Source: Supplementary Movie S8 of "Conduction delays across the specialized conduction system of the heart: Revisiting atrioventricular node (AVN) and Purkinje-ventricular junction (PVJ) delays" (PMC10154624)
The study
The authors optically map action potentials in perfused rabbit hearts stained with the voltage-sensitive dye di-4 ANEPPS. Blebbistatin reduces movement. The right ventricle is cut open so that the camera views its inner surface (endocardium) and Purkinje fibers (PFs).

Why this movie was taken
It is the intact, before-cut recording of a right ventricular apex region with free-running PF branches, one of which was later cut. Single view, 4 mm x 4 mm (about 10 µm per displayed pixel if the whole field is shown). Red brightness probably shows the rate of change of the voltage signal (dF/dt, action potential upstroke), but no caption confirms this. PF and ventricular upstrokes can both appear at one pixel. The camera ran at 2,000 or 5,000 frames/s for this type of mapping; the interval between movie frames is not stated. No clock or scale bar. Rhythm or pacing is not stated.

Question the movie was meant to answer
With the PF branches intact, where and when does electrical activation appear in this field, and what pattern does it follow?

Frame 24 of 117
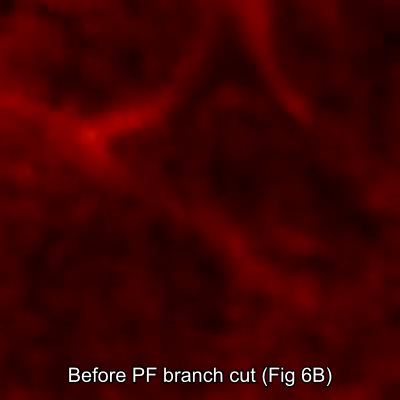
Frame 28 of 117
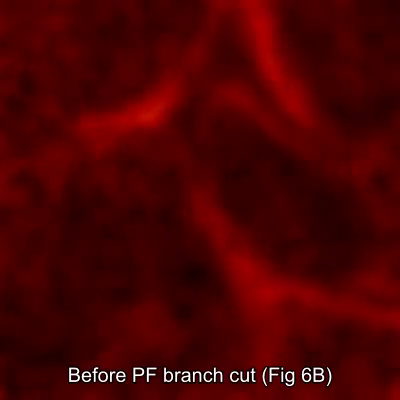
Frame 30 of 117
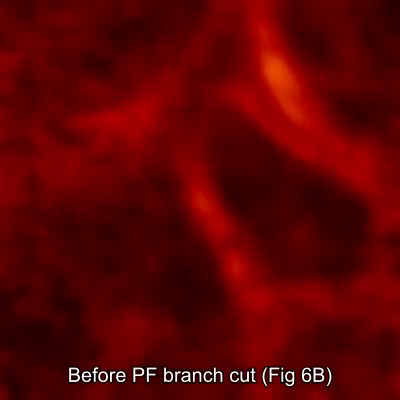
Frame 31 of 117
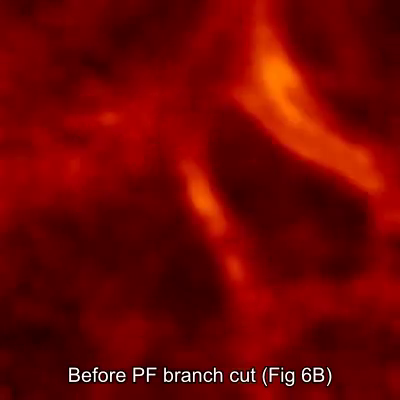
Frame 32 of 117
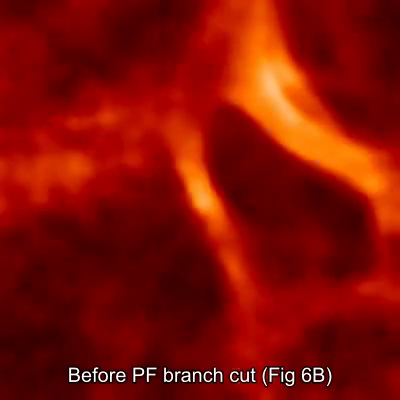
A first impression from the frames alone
After branching, the Purkinje impulse seems to run several times slower on the limb to the bend than on the diagonal, and the bend gives the strongest early Purkinje signal on the left. Seen: between frames 24 and 28 the peak moves only about 0.6 mm from junction to bend, roughly 0.15 mm per frame. The path from left edge to right edge along the diagonal is covered at about 0.9 mm per frame. The bend then outshines the junction at frame 27, and the limb above it toward the fork never shows a comparable early peak. Known: colliding wavefronts, or one reaching a sealed or poorly coupled end, can steepen the upstroke, while a heavy electrical load slows conduction. Inference: the impulse may meet one coming down from the fork, or reach the end of the superficial fiber or a loaded junction at the bend. The notes describe both arms as one impulse and do not address the unequal speeds. Few frames and temporal smoothing limit the speed ratio.

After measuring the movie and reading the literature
Late signal at one Purkinje limb's bend
In one recorded beat the early electrical signal reaches the bend of a short side limb late, but the delay may begin before the branch, the compared diagonal is itself uneven, and the bend's brightness cannot be read as a stronger upstroke, so the cause is unknown.

Some tests the claim needs cannot be run here: pacing each input alone, unsmoothed traces, and 3D tracing of the limb. There is one beat in one heart. Any cause is therefore untested.

Before the muscle fires, a faint precursor enters from the left, lights a three-way junction and appears on a short limb and a long diagonal. The limb delay is seen: junction to bend takes about 2.4 frames over 0.65 mm, or 0.27 mm/frame. By 3 of 4 timing methods this exceeds what a fast pulse planted in the movie's own noise would give; by the lowest threshold it does not. No clear early peak continues from bend to fork.

How different the diagonal is depends on the stretch and method. Measured from the same junction, the limb is 2.4-3.6 times slower by two estimators; the other two point the same way but are inconclusive. This supports the first reader. However, the diagonal is not a uniform fast path. Its middle 1.5 mm is slower than a uniform planted pulse by 4 of 4 estimators. I first concluded that this stretch is as slow as the limb; on retest that is clear only for the relative rise time (1.17, 0.76-1.93), while other estimators and a second endpoint give 1.3-2.5. I chose that stretch after seeing the data, so equality is not established.

The delay also need not follow the branch: left edge to junction is as slow as the limb by 4 of 4 estimators.

The bend's brightness is not evidence of a steep upstroke. Its raw peak is higher (75.5±3.8 vs 65.7±5.5), but not once the muscle ramp is fitted out (54±12 vs 65±4), and nearly every pixel reaches the same maximum, which implies per-pixel scaling.

Collision, sealed end and electrical load all remain possible. The weakest early signal lies beyond the bend, which slightly disfavours collision there. After the cut the left precursor is absent, but that deformed field does not test the limb, and 0 of 5 opened files offer a comparable branch.

The paper plots this recording as synchronous (Fig 6B) and measures Purkinje velocity only on unbranched stretches. Source-sink delay at Purkinje endings is known. What is left as new is one modest local delay on one limb, of unknown cause.

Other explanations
1) Limb-specific slowing by load or poor coupling at the bend, about 25%. For: junction-based ratios of 2.4-3.6 and no peak beyond the bend. Against: the left approach is equally slow (4 of 4), and main muscle activation is earliest elsewhere (right trunk and distal left leg). 2) Collision at the bend, about 8%. For: upper strand and bend cross threshold almost together (23.3 vs 23.0-23.4). Against: the weakest, latest early signal is about 0.75 mm beyond the bend (weak). 3) Sealed superficial end at the bend, about 7%: not separable from rival 1 without histology. 4) Motion alone, about 5%. For: static ridge on or beside the limb before and after the beat. Against: the precursor is timed to the beat and survives baseline subtraction.

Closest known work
Nearest opened: PMC10154624 (source): same recording, Purkinje-ventricular step delays of 2-13 ms and Purkinje velocity 0.7-3.7 m/s; left as new is only the timing of one limb at one branch. PMC12089142 (opened, passages): rabbit RV mapping and model, source-sink mismatch at Purkinje-muscle junctions, breakthroughs and collisions; no timing of single limbs in the passages read. PMC6798176 (opened, abstract passages): faster optical upstrokes go with faster conduction in mouse epicardium. PMC12433980 (opened, passages): models of distal Purkinje reconnection; no branch delay measured in the passages read. PMC6331446: search result only.

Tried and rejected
My first conclusion, that limb and middle diagonal are equally slow, was retested with four estimators and a second endpoint and did not hold across them. Peak-only timing failed beyond the bend and on the distal diagonal. The first diagonal path partly left the strand and its bootstrap was unstable (-1.2 to 6.4). Single-pixel bootstraps were too noisy; threshold 12 is too near noise. RGB sum was replaced by an approximate inverse colour table. The after-cut field is deformed, so the limb could not be matched. Frame interval is not stated.

